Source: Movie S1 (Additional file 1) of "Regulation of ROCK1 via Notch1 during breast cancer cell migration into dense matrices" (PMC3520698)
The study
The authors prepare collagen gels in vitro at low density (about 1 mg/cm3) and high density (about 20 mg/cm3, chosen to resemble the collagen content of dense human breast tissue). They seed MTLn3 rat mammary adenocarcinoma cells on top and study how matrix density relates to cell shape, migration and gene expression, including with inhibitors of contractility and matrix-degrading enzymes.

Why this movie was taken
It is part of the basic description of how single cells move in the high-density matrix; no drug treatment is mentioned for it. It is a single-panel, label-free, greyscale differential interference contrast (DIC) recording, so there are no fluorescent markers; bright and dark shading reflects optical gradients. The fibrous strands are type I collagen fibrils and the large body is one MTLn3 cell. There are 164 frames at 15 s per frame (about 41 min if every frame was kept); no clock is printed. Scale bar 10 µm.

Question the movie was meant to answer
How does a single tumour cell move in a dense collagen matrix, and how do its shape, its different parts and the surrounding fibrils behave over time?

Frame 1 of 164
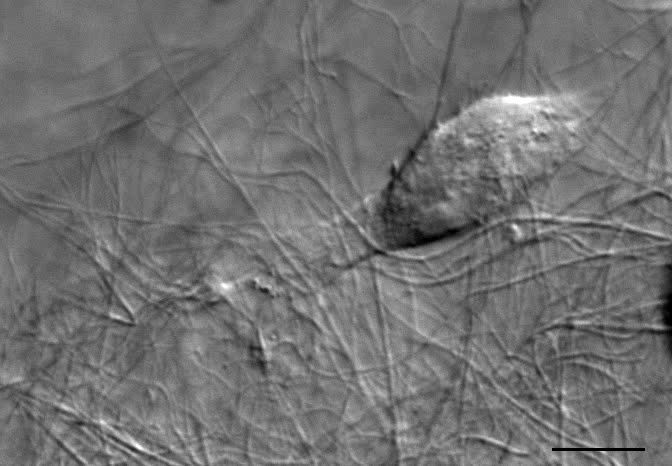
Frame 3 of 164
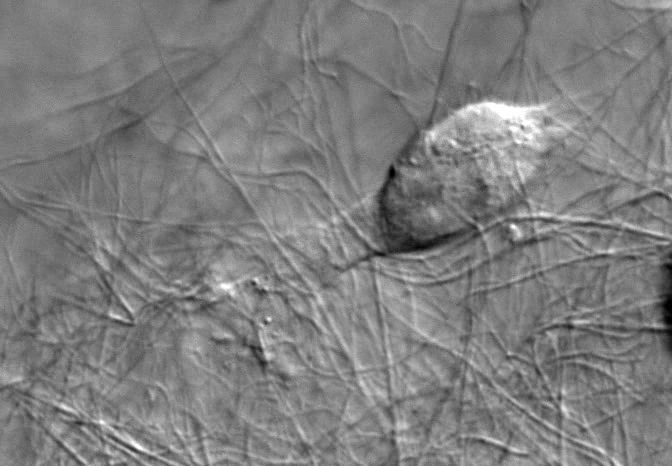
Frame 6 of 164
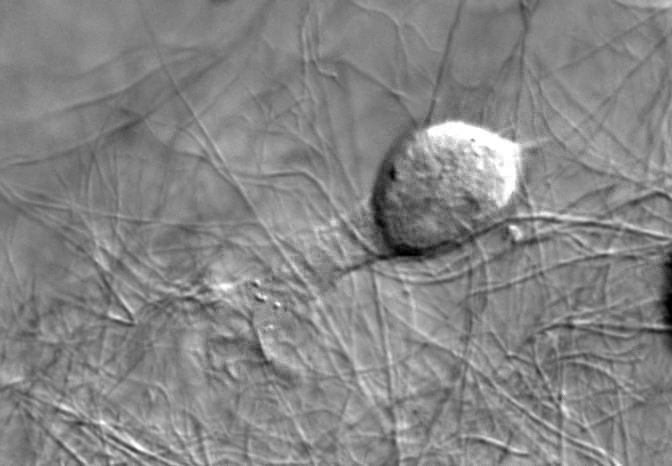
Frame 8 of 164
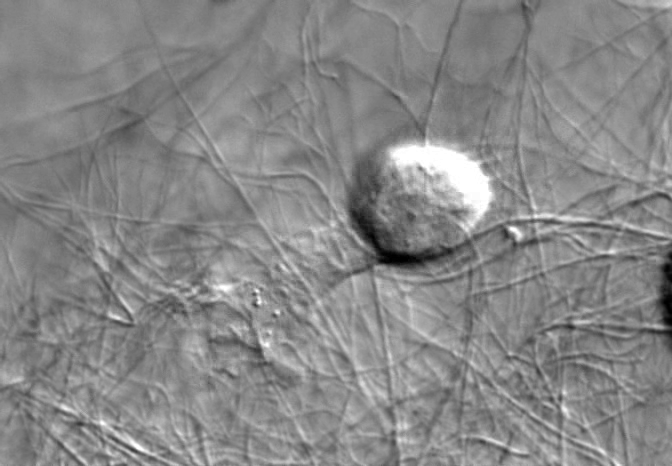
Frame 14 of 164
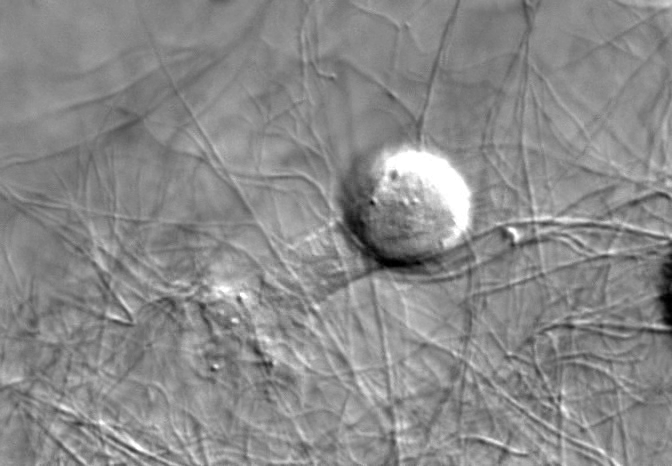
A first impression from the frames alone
Travel occurs mainly by moving the body into a protrusion that already existed, with little net gain at the leading tip. Seen: faint granular protrusion material already lies far ahead of the body in frame 1. At the end, after about 28 µm of rear advance, the cell front lies in roughly that same region. From about frame 66 to 150 a bright spot marks the corner between body front and side branch and shifts very little, although lobes around it spread and withdraw. Inference: this resembles nucleokinesis or inchworm-like translocation, in which a front anchor is set first and the contents are then shipped to it. Speed in this episode would then be limited by nuclear and rear transport, not by leading-edge extension. The notes describe stepwise advance but do not state the near-zero net tip gain. The first protrusion is faint, so its outer limit is uncertain.

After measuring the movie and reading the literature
Tumour cell body follows a pre-existing arm
In one breast tumour cell on dense collagen, the bulk moved into an arm that was already there: its rear advanced about 26-28 µm and its detectable front only about 5-9 µm net, but the front was not still, extending twice and pulling back in part each time.

What could not be tested comes first. There is one cell and one cycle; the second movie file is a copy. There is no membrane or adhesion label and no depth stack. So the true tip, the anchor, descent into the gel and what limits speed all remain open.

The first reader proposed that this MTLn3 cell moves its body into a protrusion that already existed, with almost no net tip advance. The first half stands for this cell. A moving lobe joined to the body is already there in the opening frames. The rear then advanced 26-28 µm, while the detected front gained 5-9 µm net, in 9 of 9 axis and threshold settings. The bulk gained much more than the front.

The second half needs correcting. The front extended 6-9 µm, fell back, extended again to 10-14 µm, and partly withdrew. The size of the second peak falls to 7-9 µm at stricter thresholds. A texture test that does not use motion agrees that new ground was occupied: the match ahead of the old lobe fell from 0.98 to 0.19, while three far controls stayed at 0.82 or higher; a nearer fourth fell to 0.58. The match recovered only to 0.42, and the side branch had not recovered at all, so withdrawal may be incomplete and the net gain understated. A small net gain is therefore a balance of extension and retraction, not a front set once and left alone.

The bright spots stayed within about 3 µm, but DIC cannot show adhesion. After subtracting control drift, three of three fibril patches ahead shifted 0.3-0.6 µm toward the cell at frame 91, and a rear bead was also drawn inward and then largely released. That is modest evidence for pulling at both ends, and it corrects my earlier statement that front fibrils did not move beyond drift.

The rear moved in steps: early contraction and rounding, a long pause with the round nuclear part behind a neck, then 9-10 µm more around the time the nucleus passed with a straight fold or fibril across it. A nucleus-limited cycle is an inference. Tip onset precedes rear onset at five of five usable thresholds, but it varies from frame 58 to 77, so a piston-like contribution is only weakly disfavoured.

The source paper already gives the order in Fig. 2C and its text: protrusion, body, then nucleus, with contractility and traction on fibrils. Later papers describe similar cycles. What is left is a set of distances from one cell: an ordinary finding with a small quantitative addition.

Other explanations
1. True tip advance similar to the rear, hidden by low contrast: even the largest peak is 14.4 µm against 26-28 µm for the rear, but incomplete texture recovery means net gain may be understated; 0.12.
2. Frame-1 granular material is debris or another cell: against, it moves, joins the body and is later filled continuously; 0.05.
3. Descent into the gel and projection contribute: cells are seeded on top, the round part is highly refractile, the arm lies in the fibril plane; one plane cannot test it; 0.5 as a contributor.
4. Nuclear-piston pressure drives the second tip extension. Against: the hinge fit puts tip onset at frames 58-77 and rear onset at 82, at 5 of 5 thresholds from 3.5 to 6. Weakness: tip onset is threshold-dependent (49-77), rear fits at 2.5 and 3 locked to frame 108, and nucleus entry into the neck was judged by eye, so order against the nucleus is not settled; 0.2.
5. Bright spots are optical corners and not anchors: DIC cannot tell; the front fibril shift leaves pulling near them possible but not at them specifically; 0.55.

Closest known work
Nearest: PMC3520698, the source (opened in passages plus Fig. 2C). Same cell and order: protrusion, cytoplasm, nucleus, with fibril traction. Left as new: only the distances for 1 cell and the two extension bouts.
PMC6627020 (opened in passages): HT1080 in 3D collagen and pores, nucleus delays passage then accelerates on rear release. Same stop-and-go; tip/rear accounting not seen in passages read.
PMC4643399 (opened in passages): fibroblasts in 3D collagen; protrusion, adhesion, translocation, retraction; stable front adhesions as an anterior foothold. Same concept, with adhesion markers.
PMC7490296 (opened in passages): neurons alternate leading-process extension and somal translocation. Same two-step logic, other cell type.
PMC6160491 (opened): commentary on trapped cancer nuclei and focused proteolysis. Same obstacle, other focus.
PMC7480866 (search result only): model of push-pull migration.
PMC5223602 (not openable; cited in PMC6627020): nuclear piston in tumour cells, a lead only.

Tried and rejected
S5.avi as replicate: a copy.
My first report said front fibrils moved no more than control drift. That was wrong: with the controls subtracted, 3 of 3 front patches moved 3.2-5.9 px toward the cell at frame 91.
My first report also said the piston was disfavoured because the tip starts near frame 62. The onset is threshold-dependent, so that argument is weakened.
Single-template fibril tracking: several patches next to the cell lost their match and were not used.
Intensity-threshold body front: jumps at frame 106, not used.
First correlation-map script failed, rerun; fixed-position correlation is inflated by fibril shift, so a displacement-tolerant version was added.

